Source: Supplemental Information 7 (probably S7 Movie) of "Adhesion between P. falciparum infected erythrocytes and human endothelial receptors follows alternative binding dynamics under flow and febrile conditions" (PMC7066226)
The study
The authors pump human red blood cells infected with the malaria parasite Plasmodium falciparum over cultured cells carrying different endothelial receptors, at set wall shear stresses and temperatures, and track the infected cells with image analysis. They compare parasites with and without knobs, small protrusions on the infected cell's surface.

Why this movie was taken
The text cites S7 and S8 for flow experiments on HBEC-5i, a human brain endothelial cell line that displays chondroitin sulfate A (CSA). The infected cells are of the IT4 isolate, trophozoite or schizont stage, selected beforehand over HBEC-5i. These flow runs were at 22, 37 or 40 °C; which temperature, and whether the parasites have knobs, is not stated for this file. Single panel, transmitted light, no fluorescent marker. The methods give one image every 5 s, and tracking for 30 min at 0.9 dyn/cm²; the movie's exact time span is not given. No clock or scale bar is visible in the two frames seen.

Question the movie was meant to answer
How do infected red cells behave on the endothelial layer under flow, and does their number on it change over time?

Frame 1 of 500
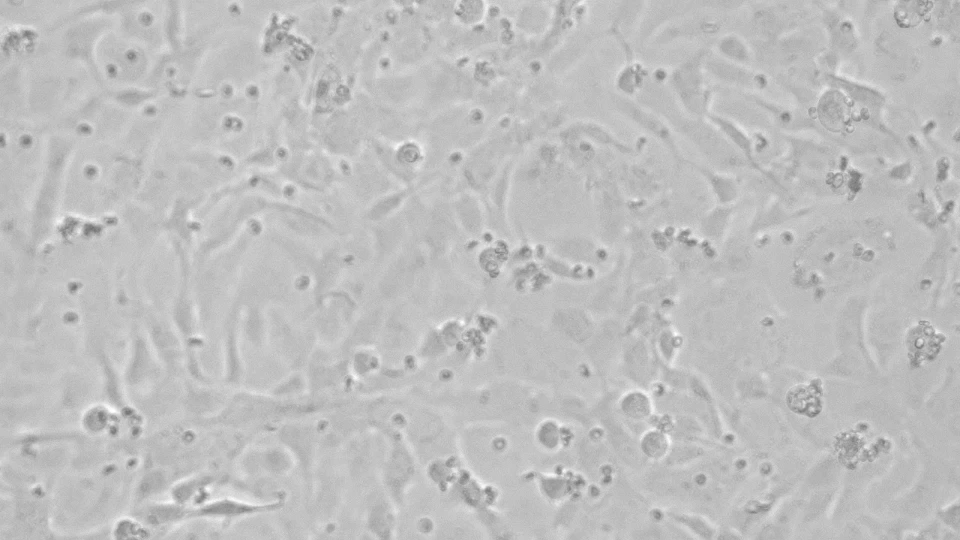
A layer of human brain endothelial cells (HBEC-5i) forms the vessel-wall side of this system: spread, partly elongated cells whose faint outlines cover most of the field. Above them, pumped medium carries red cells infected with *P. falciparum*. A trophozoite or schizont exports PfEMP1 adhesins to its host cell's surface; in other work, the variant VAR2CSA binds CSA, so this HBEC-5i-selected population probably uses it. Where knobs are present, they concentrate PfEMP1 and raise it toward the endothelium. Each bond is brief, so whether a cell stops, rolls or is swept away depends on how fast new bonds form against the drag. In patients, such binding holds mature parasites in small vessels, away from the spleen. The experiment tests how well this contact holds under flow.

Many infected cells are already at the layer: small, compact, dark bodies, probably darkened partly by the parasite and its hemozoin, lie singly over flat cells or in short chains and clumps. Several clumps sit against larger rounded cells, probably endothelial cells that are retracting or dying; some granular masses could instead be cell debris. Uneven CSA display or red cells sticking to one another could explain the clumping. One frame cannot separate firm adhesion from rolling or settling.

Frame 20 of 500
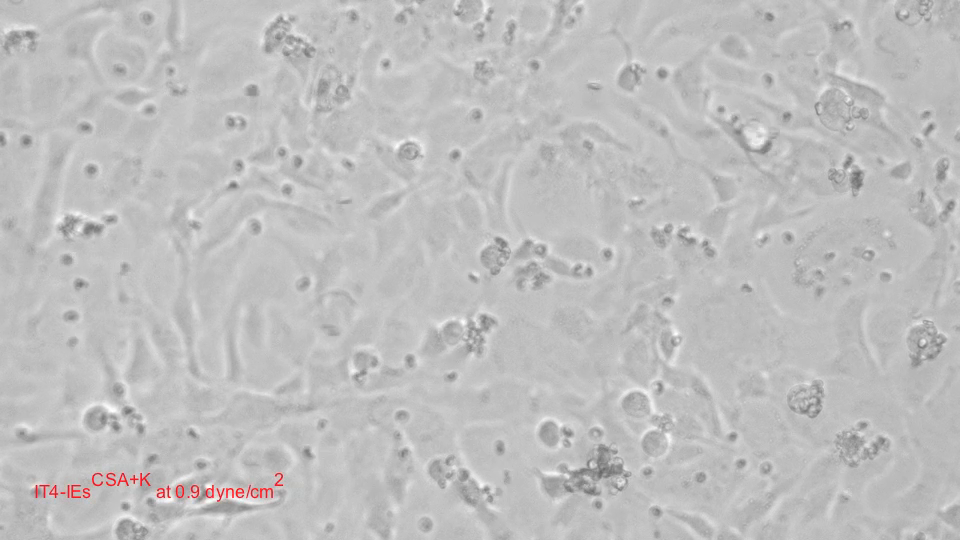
The caption reads "CSA+K" at 0.9 dyn/cm², so these are probably the knobby, CSA-selected parasites. Two kinds of contact with the endothelium now separate. Many single infected cells keep their places, and a few creep by less than a cell diameter, as expected if bonds at the trailing edge break while new ones form ahead. Others appear or vanish between frames, so arrival and release run side by side; some thin, edge-on profiles suggest cells flipping over. The number of held cells does not change yet.

A large preformed aggregate of red cells comes in with the flow. At frame 15 it is a motion-blurred clump over the upstream layer, and one frame later it has lodged on the spindle-shaped, partly retracted endothelial cell that already held a cluster, where it stays with slight rearrangement. It crossed about a third of the field in one frame, so it was carried rather than rolling; both adhesins and simple obstruction could have stopped it. A bright, blurred round cell at frame 20 was absent at 19, so it is probably a detached cell drifting past.

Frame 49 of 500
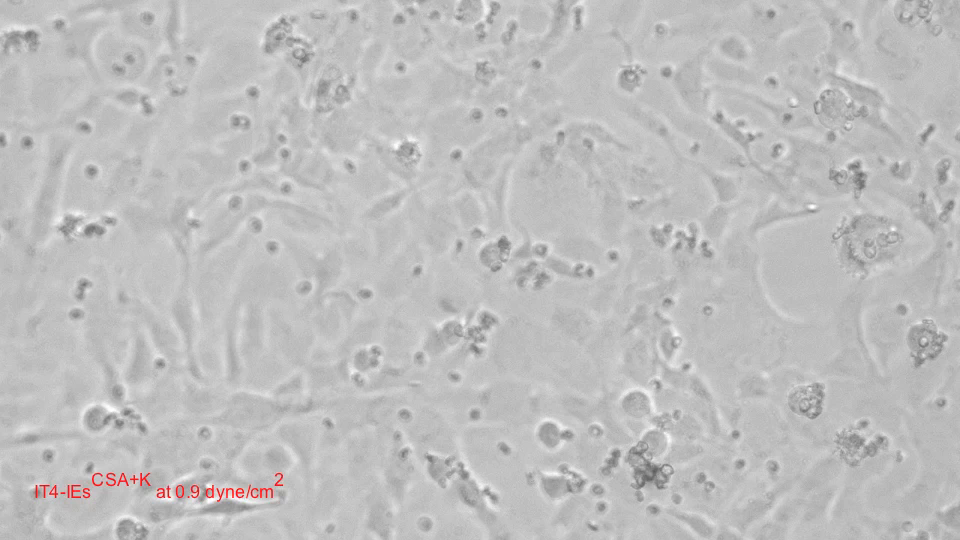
The endothelial layer itself is now failing in one place. A large, flat cell carrying several infected red cells loses its spread shape: its margin grows more distinct at first, then between frames 43 and 48 it collapses abruptly into a compact, granular body with a ruffled rim, leaving a smooth gap, probably bare substrate. Slow loosening followed by sudden recoil suggests adhesions giving way under cytoskeletal tension, perhaps aided by flow. The infected cells stay on it and are carried inward, so their contact outlasts the host cell's grip. Whether they helped cause the collapse or simply sat on a dying cell cannot be told.

The large aggregate's hold on the spindle cell proved temporary: by frame 24 it has moved several red-cell widths downstream onto neighbouring rounded cells, where it stays, with a smaller piece beside it. The bright round cell is gone at frame 21, so it never bound. Most single infected cells hold or creep, with no clear change in number.

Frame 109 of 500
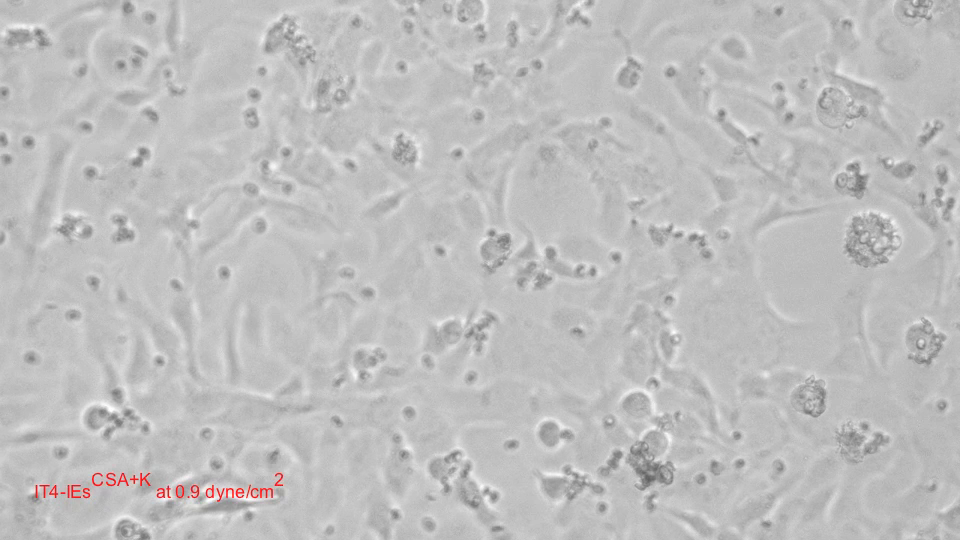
The collapsed endothelial cell now rounds up and blebs. By frame 59 its ruffled rim has become knob-like bulges, and it then contracts more slowly into a compact, beaded sphere. Blebs form where cortical actomyosin pressure pushes membrane off a weakened cortex. This could be apoptosis, but detachment alone can cause it, and no death marker is available. The cell stays anchored under flow, and the infected cells on it become hard to tell from blebs. Similar beaded bodies nearby are probably endothelial cells that collapsed earlier.

Neighbours do not close the gap; its border barely moves. Red cells cross it for one frame at a time, as at 89 and 99, and none stays. The intact, very flat endothelium just upstream of it also holds none, so missing endothelial CSA is not the only explanation.

On the upstream layer, a few cells break from a granular clump between frames 56 and 57, shift about two cell diameters downstream, and lodge beside a single already held there. They stay through 109. Held infected cells are becoming more numerous, by roughly a tenth across the field.

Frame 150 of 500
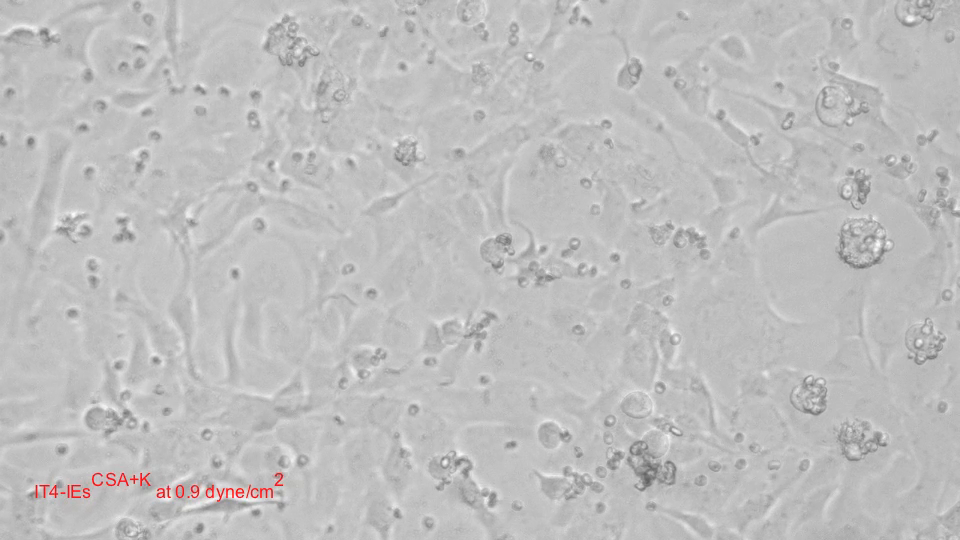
Infected red cells now show a range of bond lifetimes on the endothelium. Many singles and most clumps keep their places. A few singles advance by up to about one cell diameter, mostly in the same direction, which is downstream. That fits slow rolling, with VAR2CSA–CSA bonds probably breaking behind and re-forming ahead. Other cells touch the layer only briefly, appearing in one frame and gone by the next, as near the collapsed cell around frames 116–136. Arrivals outnumber departures: held cells rise by roughly a tenth again, with new singles in the upstream part of the layer.

The collapsed endothelial cell changes little: it stays rounded and anchored, with a larger clear bleb on one side from about frame 116. The sharper blebs at frame 150 mostly reflect refocusing. Its gap does not close, and red cells seen over it do not stay. The flat intact neighbour stays equally empty, so this says little by itself about the need for endothelial CSA. A single at the gap's upstream corner holds while creeping toward the edge.

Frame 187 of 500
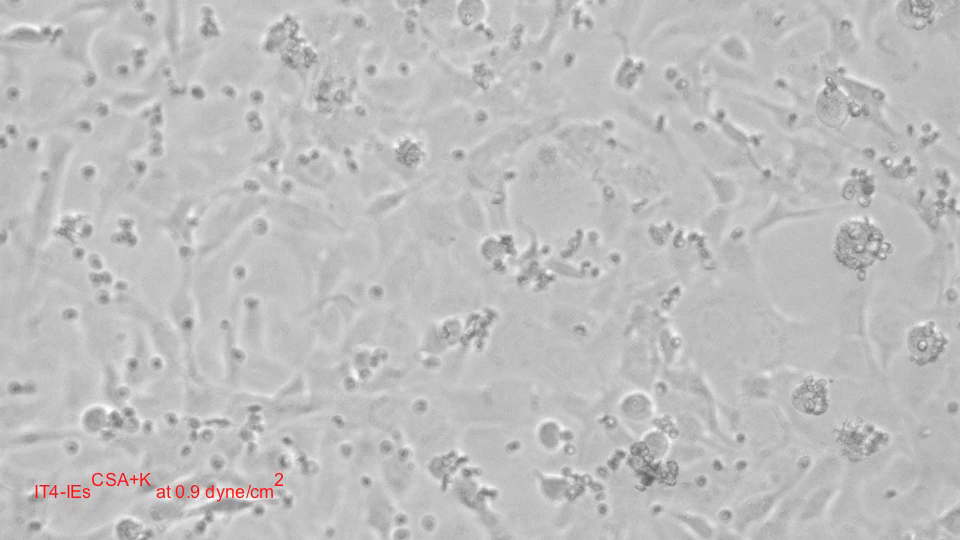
A loose clump of infected red cells travels across the endothelium while coming apart. It appears beside a rounded endothelial cell in the upstream part of the layer by frame 154. It advances about one and a half red-cell widths per six frames at first and about twice as fast after frame 177, and by frames 181–187 it is a smaller cluster with short chains and singles strung out behind it. This progress fits rolling through repeated breaking and forming of VAR2CSA–CSA bonds, speeding up as the clump leaves cells behind. Cells probably drop off where their bonds to the endothelium outlast those to their neighbours, so a clump can seed a wider area.

A short chain that lands beside the gap by frame 169 instead holds through frame 187. Other small groups grow upstream, and held cells across the field increase by about a tenth, so arrivals now clearly exceed losses.

A large defocused body at frame 162, probably a clump or detached cell, passes above without binding. The gap stays open, and single cells seen over or beside it at frames 175 and 181 do not remain. The collapsed cell stays anchored.

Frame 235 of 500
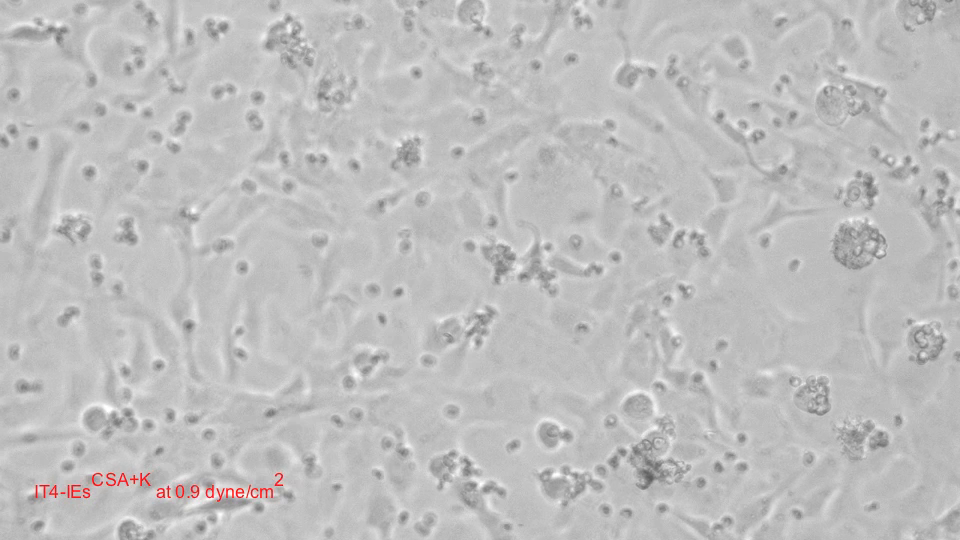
Infected cells redistribute on the endothelium while their number still rises. The travelling clump ends its roll: its leading part races several cell diameters per frame from frame 189 and has left its track by 192, probably because too few bonds were left to brake it. Some singles and a pair dropped along its path stay, so the clump has seeded new endothelium.

Beside the spindle-shaped endothelial cell, a rounded cell carried a small cluster on one side. Red cells gather at its lower edge from about frame 209, and by 219 a larger cluster masks most of its smooth outline, persisting through 235. New arrivals could be held by endothelial CSA or by cells already there, but the endothelial cell may also have shrunk beneath its load.

Upstream, a row of red cells that lands by frame 187 rearranges into pairs and stays. Held cells increase by about another tenth, most of the upstream gain persisting. The collapsed cell stays anchored. The bright edge of the neighbour bordering its gap has faded to about half, so that margin is probably thinning or spreading.

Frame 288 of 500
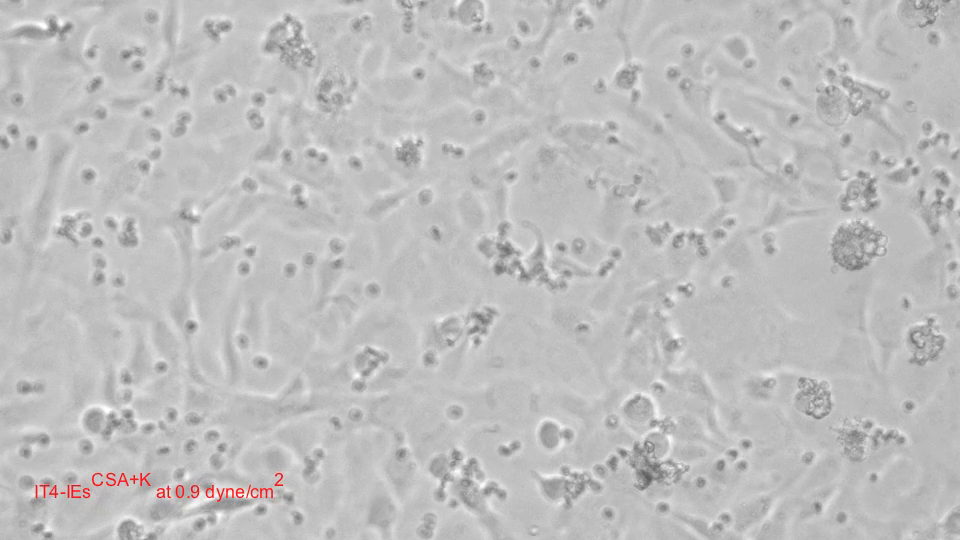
Infected red cells are rearranging within their groups on the endothelium more than they are increasing in number. Several clusters now sit mainly on the same side of rounded endothelial cells, the downstream side, with the red cells on one cell near the bottom shifted that way by frame 288. Drag may push rolling cells past the crown into the lower shear behind it, where their bonds last longer; cohesion between red cells could also hold them there.

Some groups gain members: two neighbouring clumps on the lower endothelium have become more continuous. Others do not keep theirs, as when a granular endothelial body carries extra red cells at frame 253 and has lost them by 261.

Near the gap, a single infected cell on the endothelial margin holds throughout and has a companion by frame 288. Cells over the gap keep changing from frame to frame, some looking thin and tilted, and none settles in its centre. The flat, intact endothelium beside the gap holds none either, so endothelial cells probably differ in how well they bind, and the empty gap alone does not show that CSA is needed. Total number stays nearly level.

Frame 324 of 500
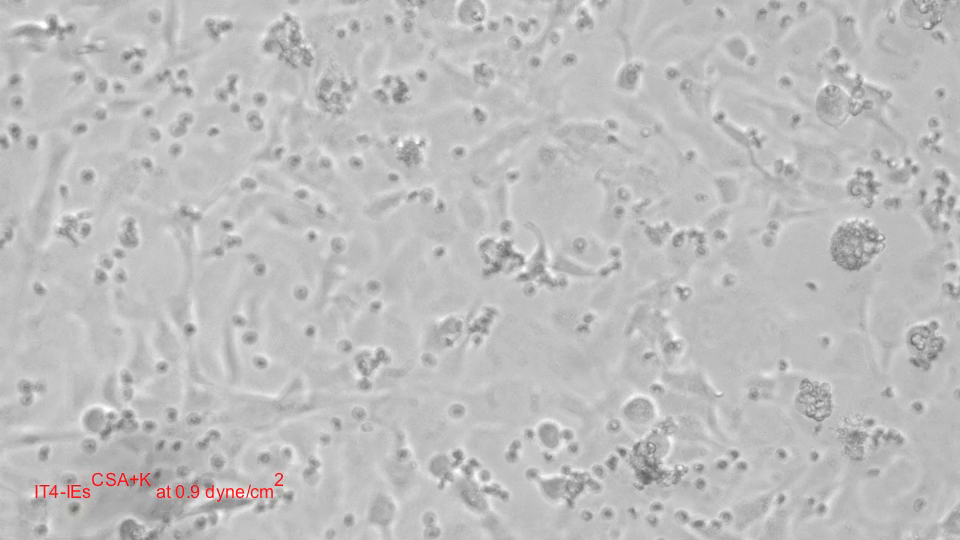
One infected red cell now gives the clearest rolling track so far. Over the upstream endothelium it glides nearly three cell diameters downstream between frames 296 and 302, almost stops until about 314, then creeps and slips again, covering about five diameters by 324. Such uneven progress fits rolling in which a few VAR2CSA–CSA bonds hold it, break, and re-form ahead. A neighbour holds until frame 322 and then shifts by just over a diameter, while another on an endothelial process stays firm, so grip differs widely under the same drag.

A clump caught on a granular endothelial body at frame 310 slides downstream by 318, still tethered by a short string of cells, and separates and loosens by 322–324. Red cells beside the spindle-shaped cell pack more tightly, and a rounded endothelial cell on the lower layer gains a few, while others toward the downstream side look less loaded. Arrivals again slightly exceed losses, with held cells up by several percent; a defocused shadow, probably a passing body, obscures one upstream patch at frame 324. The collapsed cell stays anchored.

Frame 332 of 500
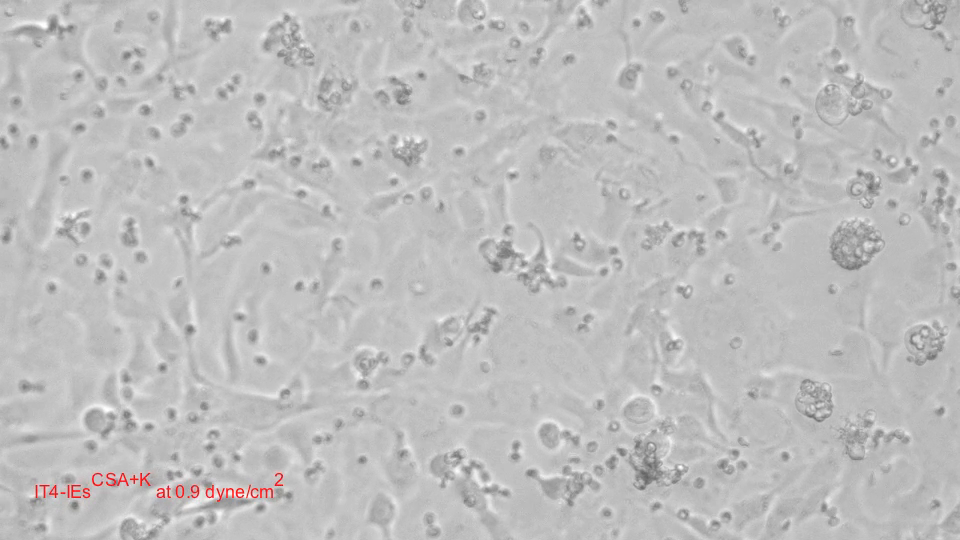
Single infected cells on the upstream endothelium now show grip differing cell by cell under the same drag. Near one elongated endothelial process, four singles hold their exact places. A fifth above them stays put until frame 329, then slips downstream about half a diameter by 331. Another, nearer the upstream edge, holds until about 327, advances roughly one diameter by 329, then almost stops. Such stop-and-go movement fits a few VAR2CSA–CSA bonds breaking behind while others form ahead. The firmly held cells probably have more bonds, or sit over denser CSA.

Other cells touch only briefly: two or three beside the process leave by frame 325, and different ones appear near it at 328, 329 and 332. The shadow has cleared by 325, supporting a passing body. The crowd beneath it thins by 328, but more cells are there again by 332, so turnover continues without a clear net change.

Several infected cells now string out downstream of a rounded endothelial cell whose load looks lighter, probably shed from it. The collapsed cell stays anchored.

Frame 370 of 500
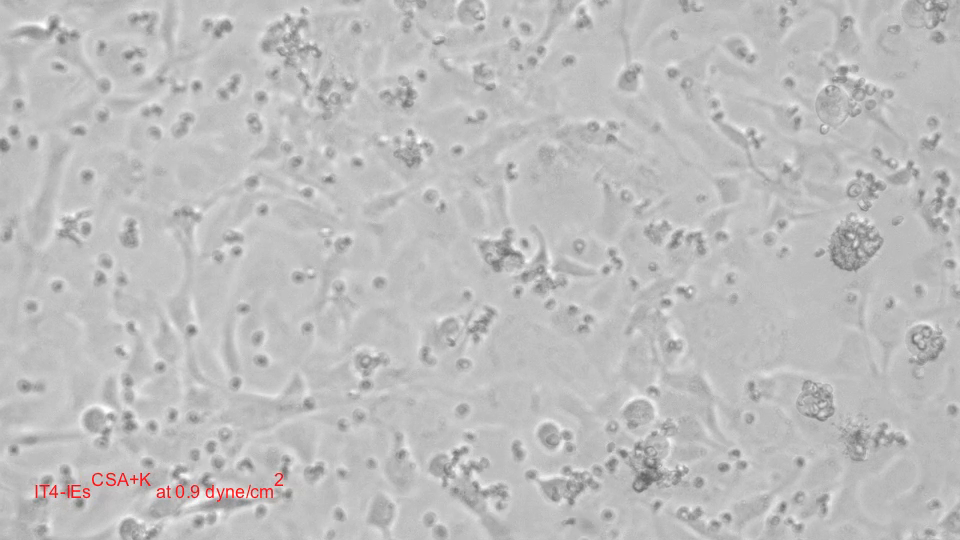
The collapsed endothelial cell can still capture red cells, even though it has lost its spread shape. By frame 351 a single infected cell rests against its upstream edge, and a second rounded body sits on its upper margin. Both remain through frame 370, although the second could be a new bleb. Cells over the bare gap keep changing from frame to frame, apart from two held at its upstream corner. Persisting CSA on the rounded cell could explain the capture, although the raised body may also simply intercept cells or shelter them from drag.

In the upstream layer, a compact red-cell clump holds until about frame 357, then loosens by 364. Its members reach toward the next granular endothelial body by 370, probably as contacts between red cells give way to drag.

The endothelium keeps remodelling too: a flat cell's margin draws into a pointed peak by about frame 351, probably local retraction. The neighbour's edge along the gap has lost most of its relief and crept slightly inward, probably a thin lamella spreading. Many singles hold while others exchange, and held cells rise by roughly a tenth.

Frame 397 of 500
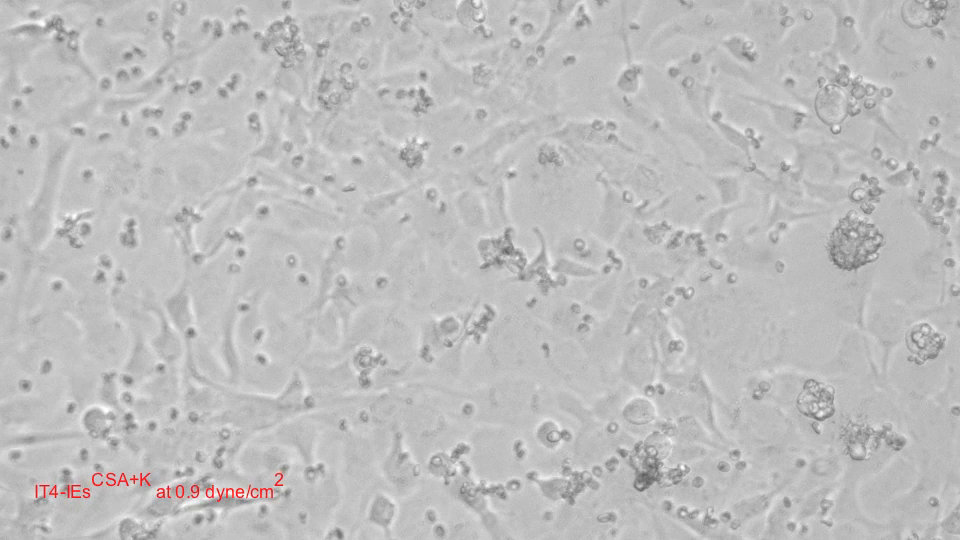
A single infected cell is captured where two endothelial processes meet on the upstream layer. It arrives at frame 372, reaches the junction by 373 and holds there through 397. Its dark body makes the process look as if it ended in a rounded tip. The stalk below it, running to the neighbouring cell body, is still faintly visible through about frame 394. It drops out when the focus changes near 397, so no detachment is shown. Process edges and junctions may offer more CSA or slower flow. Infected cells at the upper end of the process and two beside it hold throughout, while others around them exchange from frame to frame.

A compact clump upstream spreads into a chain by frame 375, partly by gaining cells, and keeps that form. An arm of red cells on the downstream side of a granular endothelial body breaks away between 370 and 372, and one piece lodges just beyond it and stays.

The infected cell on the collapsed cell's upstream edge gains a companion by 385, but both are gone from that edge by 397, so that capture was temporary. Held cells increase slightly overall.

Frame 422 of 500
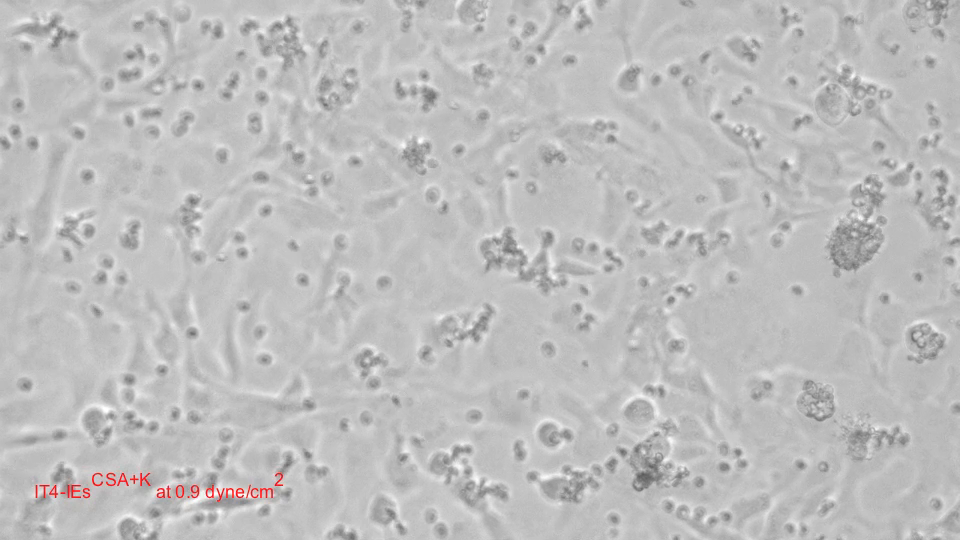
Infected red cells build up at several endothelial sites that already carried them. The upper end of the process with the captured cell held only a few at frame 397. It gains more, most clearly from about frame 414, and by 422 they line it down toward the captured cell, which still holds. On the mid-layer, the red cells beside a small rounded endothelial cell now cover most of its smooth outline. The spindle-shaped cell's narrow peak, bare at frame 406, carries a red cell by 410 and at least two at 418. Existing cells may slow the flow or stick to newcomers, while CSA holds the group. The field-wide number of held cells changes little here, so this is mainly local growth; defocus after 397 also makes cells look darker.

Many singles near the elongated process hold throughout, including the pair beside it. One pale single below keeps its place until 414 but is gone by 418, so even a long-held cell can leave. Others appear for only one sampled frame. The collapsed cell stays anchored, and the cells just above it look more continuous with its upper margin. The gap remains largely empty despite single cells over it.

